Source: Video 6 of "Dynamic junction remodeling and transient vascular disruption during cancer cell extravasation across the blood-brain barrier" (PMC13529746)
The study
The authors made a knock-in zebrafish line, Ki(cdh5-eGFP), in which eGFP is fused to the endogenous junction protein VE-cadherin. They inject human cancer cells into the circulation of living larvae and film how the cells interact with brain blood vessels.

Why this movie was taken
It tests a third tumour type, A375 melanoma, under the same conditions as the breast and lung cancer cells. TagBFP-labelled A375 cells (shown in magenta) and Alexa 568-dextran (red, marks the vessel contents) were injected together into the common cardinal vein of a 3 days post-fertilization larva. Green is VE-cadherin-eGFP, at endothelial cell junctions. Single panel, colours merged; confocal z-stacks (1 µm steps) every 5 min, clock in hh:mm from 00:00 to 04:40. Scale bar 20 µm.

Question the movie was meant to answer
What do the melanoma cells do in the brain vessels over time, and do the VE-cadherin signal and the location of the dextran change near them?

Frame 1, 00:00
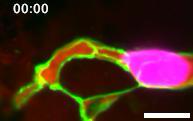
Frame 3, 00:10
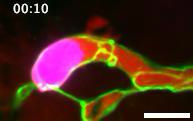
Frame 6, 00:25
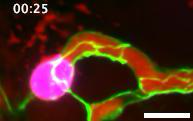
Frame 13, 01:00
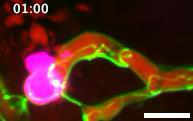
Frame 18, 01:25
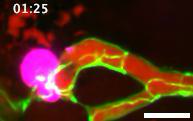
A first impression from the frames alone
Exit in two mechanically different steps: an endothelium-covered pouch, then a smooth lobe without VE-cadherin that takes over the cell body. Seen: the cell swells into a pouch that keeps a VE-cadherin rim (00:15-00:30). A bud outside the junctional ring appears at 00:40, becomes a lobe by 00:55 and a sphere by 01:25, while the enclosed lobe shrinks. Known: zebrafish endothelium can envelop arrested tumour cells, and confined A375-type melanoma cells can bleb. Inference: pouching alone did not free this cell. It seems to have left its cover by pumping cytoplasm through a small opening, which would link endothelial envelopment and bleb-driven escape in one cell.

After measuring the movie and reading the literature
Tumour cell leaves brain vessel by lobe transfer
In one melanoma cell wedged in a fish brain capillary, about half of the cell's outline moved in 45 minutes from a pocket edged with vessel-junction protein into a lobe lacking that protein, and one lung cancer cell in another movie did much the same.

Three tumour-cell exits could be examined: one A375, one A549, one MDA-MB-231. Two show a covered stage followed by a lobe; the third passes between frames and cannot be staged. What would settle the mechanism (endothelial membrane, tumour myosin, unprojected stacks) is absent, so only the sequence is established.

In the main movie a melanoma cell arrests where a capillary narrows into a downstream branch. From 00:15 to 00:40 VE-cadherin rims and veils it; 0-4% of its projected area is veil-free. A bud then emerges to one side. The veil-free share reaches 24% at 00:55, 46% at 01:25 and levels off near half. Rim signal at 00:55-01:05 is 71-202 on the pouch and 7-28 on the lobe. The lobe interior is not zero: 25-38 against 49-62 in the pouch and 12 in tissue. Projected area changes little while the lobe grows, though it varies more before and after, so a shift of material from pouch to lobe is likely, not measured as volume.

The pouch is probably stretched vessel. The wall carries a similar veil where no tumour cell sits, and at the end a tracer-filled, junction-bearing compartment joined to the branch occupies the place. Against this, the tracer share there does not rise steadily: 33% at 01:15, 22% at 03:15, 56% at 04:40. Envelopment is therefore disfavoured, not excluded.

A bleb is not shown. The opening is about 8-11 um until 01:10 for a cell about 17 um wide, then wider; growth takes about 45 minutes and the early bud is lumpy. Ordinary squeezing through a junctional gap would look the same.

The A549 cell sits inside its junction cage, then an uncovered lobe grows from about 00:40-00:50 while the ring tightens behind it. Its early cover is less complete: 21-26% already reads veil-free before exit. Dextran escapes before the bud in A375 but after lobe onset in A549, so leakage does not mark the second step.

The paper reports arrest, junction loss, shape change, leakage and resealing, and argues for passage between endothelial cells; it does not describe lobe transfer. Its figure images could not be opened. The nearest opened work saw covering and invasion combined in 3 of 17 exits of HeLa clusters. What remains new is the timing against VE-cadherin in two single cells: a modest new example, with no demonstrated link between envelopment and bleb-driven escape.

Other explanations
(1) Pressure-driven giant bleb pumped through a small opening: about 15%, seen in 0 of 3 cells as such. For: rounded lobe, near-constant area during growth, emptying pouch. Against: 8-11 um opening, about 45 min growth, lumpy early outline; blebs are normally much faster (established knowledge). (2) Endothelial envelopment, then escape: about 12%. For: junction rim persists, late refilling is not steady. Against: the place becomes a tracer-filled compartment again and no separate new endothelial sheet is seen. Untested without a membrane marker. (3) Lobe covered by endothelium with little VE-cadherin, or lying in another branch in depth: about 8%. For: lobe green 25-38 is above tissue background 12. Against: still below the pouch in the same frames, and no vessel outline surrounds the cell up to 04:40. (4) Bleed-through, saturation or bleaching as cause of the pouch/lobe difference: unlikely, since both have equal saturated red and blue in the same frame; bleed-through may explain the residual lobe green.

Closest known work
Nearest opened: PMC4277486 (passages): HeLa emboli in zebrafish, endothelial covering in 9 of 17 exits, active invasion in 5, both in 3. Same: covering and invasion can combine. Different: clusters, new endothelial sheets, 11 h observation, no junction marker. Left as new: the timed pouch-to-lobe transfer relative to VE-cadherin in single cells, in 2 of 3 cells. PMC13529746 (source, opened): same movie; crossing with junction loss and repair. PMC6433661 (opened, passages): melanoma crosses brain endothelium between cells, breast cells often through them; electron microscopy. PMC10605101 (opened, passages): live VE-cadherin-GFP in vitro, melanoma intercalates at junctions only. PMC4183660 (opened, word search): 'bleb' only in its references. PMC6391022 (abstract only): zebrafish germ-cell blebs fill by cytoplasmic inflow at constant volume; not extravasation. PMC4328143, PMC13483959, PMC12338549 (abstracts only): stable blebs; bleb-based melanoma migration. Searches 27-29, 33-35 and 38 showed no paper describing this sequence; they match titles and abstracts only.

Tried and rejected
Automatic waist finding was unreliable because the lobe/pouch axis turns; only f11 gave a clear dip in A375 (f12-13 gave 27-28 px, about 12 um, with small dips), so boundary chords were added. In A549 the clear dip is 19.9 px (8.7 um) at f13. The veil-free threshold flags 21-26% of A549 before exit (f4-7), where the veil is faint, so it is read with the images. Leak as a clock failed: extravascular red in A375 rises from 12 px (00:15) to 101-221 (00:20-00:25), before the bud, and stays variable; in A549 it rises at 01:00-01:05, after lobe onset. The fixed dextran box is weak evidence for refilling because it does not rise steadily. My first version said 'most of its body' and 'drops to background' for the lobe; the numbers support about half by 01:25-01:45 and a low, non-zero lobe signal.

